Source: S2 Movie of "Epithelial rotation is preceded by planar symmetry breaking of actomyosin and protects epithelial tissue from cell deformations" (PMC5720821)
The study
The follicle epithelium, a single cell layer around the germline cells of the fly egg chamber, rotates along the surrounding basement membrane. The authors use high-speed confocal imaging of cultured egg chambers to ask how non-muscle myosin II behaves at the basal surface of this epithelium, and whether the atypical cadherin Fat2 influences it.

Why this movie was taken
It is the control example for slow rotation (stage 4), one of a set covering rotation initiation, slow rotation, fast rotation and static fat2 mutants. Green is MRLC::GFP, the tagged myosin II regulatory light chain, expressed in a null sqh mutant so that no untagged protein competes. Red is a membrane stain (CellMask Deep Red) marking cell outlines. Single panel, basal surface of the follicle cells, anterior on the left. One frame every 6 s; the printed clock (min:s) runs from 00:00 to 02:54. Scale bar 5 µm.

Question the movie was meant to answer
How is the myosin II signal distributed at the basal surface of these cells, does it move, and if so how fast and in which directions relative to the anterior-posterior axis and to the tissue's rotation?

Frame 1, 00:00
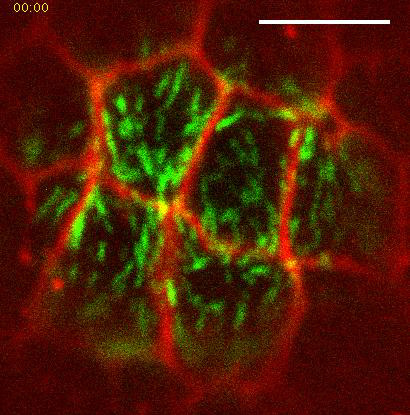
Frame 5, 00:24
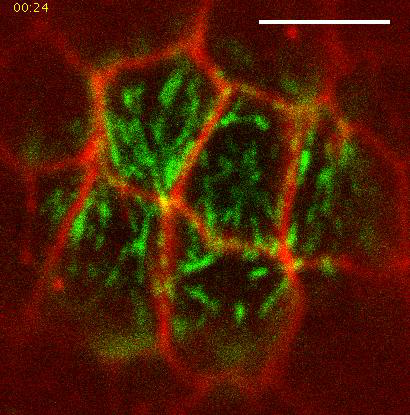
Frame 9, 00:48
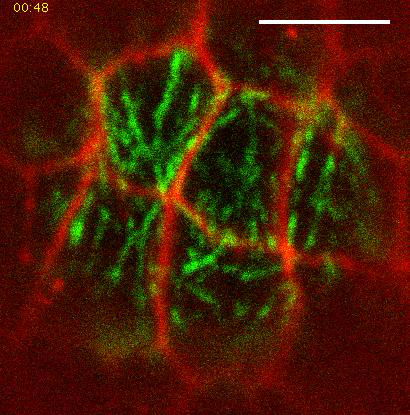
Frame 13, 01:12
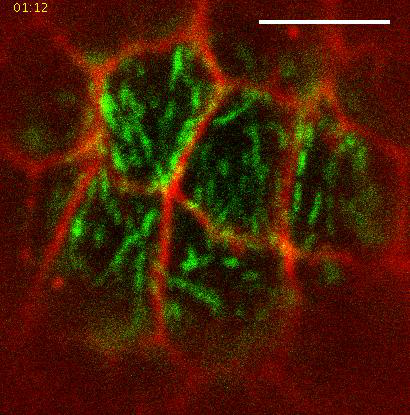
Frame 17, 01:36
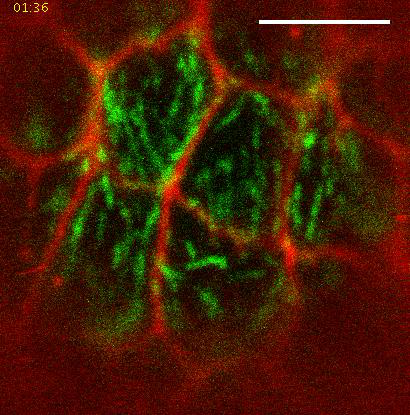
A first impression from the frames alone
The bias of myosin motion against rotation may fade as the epithelium slows. From the notes' measurements: about two thirds of fast displacements ran against the advance in the first minute and fewer than half in the last. Tissue advance fell from about 0.3 to 0.1 µm/min after 01:36. Inference: the balanced whole-movie average could hide a time-varying coupling, with retrograde myosin bias present only while cells advance, as in a clutch or retrograde-flow model. With one field, one slowdown and bleaching it may be coincidence.

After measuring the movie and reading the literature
Fading myosin bias mirrors slowing cells, not myosin
In one egg chamber, myosin drifts backward relative to the cell outlines while the cells advance and less so once they slow, and most of that change can be accounted for by the cells' own motion rather than by a change in the myosin.

Limits first. This is one movie, one slowdown and five cells. Three tests that the explanation needs cannot be run here: a matrix marker, a z-stack to exclude focus, and a second stage 4 movie.

What is seen: outlines advance at about 0.4 µm/min until about 01:12, then slow to nearly zero, while three of three red specks stay almost fixed. Myosin displacements over 0.5 µm/min run against rotation in 69, 57 and 41% of cases in successive minutes; at over 1 µm/min the bias falls in 4 of 5 cells and rises in the fifth. Searching for each dot around the cells' own motion reduces this to 55, 50 and 34%. Correlation of the green texture, with no linking, also gives the trend: -0.25, -0.13 and +0.09 µm/min relative to the cells.

Against the fixed image frame, the same field-wide pattern drifts at +0.11, +0.12 and +0.14 µm/min. Shuffling image-frame velocities in time and subtracting the measured tissue motion reproduces the fade: 71 to 40%, against 66 to 38% observed. So most of the fade needs no change in myosin; the cell bodies simply stop passing over it.

Several measurements oppose a strictly constant myosin. Outline and myosin velocity rose together in 5 of 5 cells from the first to the second window, and the per-cell slope is 0.34±0.17. Cell-centred tracks give an image-frame velocity falling from 0.27 to 0.14, and a fade smaller than the shuffle predicts. A reversal check of the estimator missed by up to 0.14 µm/min. Partial carrying along is therefore likely. It still does not favour the first reader's mechanism, because myosin that is carried along less as cells slow would strengthen, not weaken, a retrograde bias. Focus also changed during the movie and is not excluded.

Elsewhere, the fading repeats in direction in the fast-rotation movie, where image-frame myosin slows as well (slope 0.40±0.15); the initiation movie is weak; the static fat2 movie shows no trend within large errors.

Mechanism is untested. Published work on the same cells found stress fibres whose adhesions stay fixed to the basement membrane as cells move past (PMC8610420), which would fit. The source paper measured directions after making membranes static and reports 59% retrograde at slow and 77% at fast rotation; I found no time course or matrix-frame analysis in what I read. Its metric includes cell speed to some degree, but that cannot produce the 72% asymmetry before rotation.

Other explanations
1. Myosin transport itself changes with rotation (the first reader's coupling), about 15%. FOR: cell-frame trend in 4 of 5 cells; the against-list above allows some change in image-frame myosin. AGAINST: that change has the wrong sign for the proposal: image-frame myosin, where it changes, moves less with rotation as cells slow, which alone would raise rather than lower retrograde bias.
2. Focus change on a curved tissue shifting outlines relative to basal cortex, about 15%, not excluded. FOR: one outline thins 28 to about 14-16 px (a second one thickens, 16 to 20-25), interior/outside red falls 0.55 to 0.19, bottom-cell green falls then rises. AGAINST: outlines in all five cells shift the same way; a dome would give mostly radial shifts (inference). Needs a z-stack.
3. Linking bias as the sole cause, about 5%. FOR: shuffled frames with an unmoving search centre give 77% down at >0.5 in the first third (n=27), and cell-centred search cuts the bias from 66 to 55%. AGAINST: correlation without linking shows the trend.
4. Fixed-pattern noise: not supported; 2 of 2 empty corners correlate within 0.02 of zero.
5. Bleaching or fewer tracks: segments fall 414 to 253, green mean 43.5 to 36.7; correlation does not depend on track number.
Remaining about 5%: chance in a single slowdown.

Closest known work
PMC8610420 (opened, passages): myosin-labelled stress fibres in migrating follicle cells treadmill; front-formed adhesions stay stationary relative to the basement membrane and this depends on movement. Same: the same tissue and marker, cells moving over substrate-held actomyosin. Left as new: only the within-movie comparison of direction bias with falling cell speed, and the point that a membrane-registered bias includes cell speed.
PMC5720821 (source, opened): bias across stages, membrane frame only.
PMC12424739 (searched inside): hits only in references.
PMC12849310 (abstract only): retrograde flow and clutch in Dictyostelium.

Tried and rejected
Matching to frame 1 with a ±16 px search saturated; frame-to-frame shifts were used. Lab-centred tracking alone overstates early bias. Time reversal in the cell frame is not a null for the trend, since reversing order and sign preserves it; as a level check it was off by up to 0.14 µm/min (got -0.06/-0.01/+0.17, expected about -0.09/+0.13/+0.25) and returned a slope of 0.45±0.24 where about 0 was expected. The estimator's error is thus not small against the effect, and the slope of -0.02±0.12 should not be read as precise. Temporal high-pass flanks: image-frame excess up in all thirds, cell-frame excess switching from down to up, but sensitive to rod width. S3 whole-field correlation was dominated by large rear dots until masked. Not run: lagged cross-correlation (too few independent windows); a track set restricted to the authors' 2 µm/min dots; shuffle test in S3.

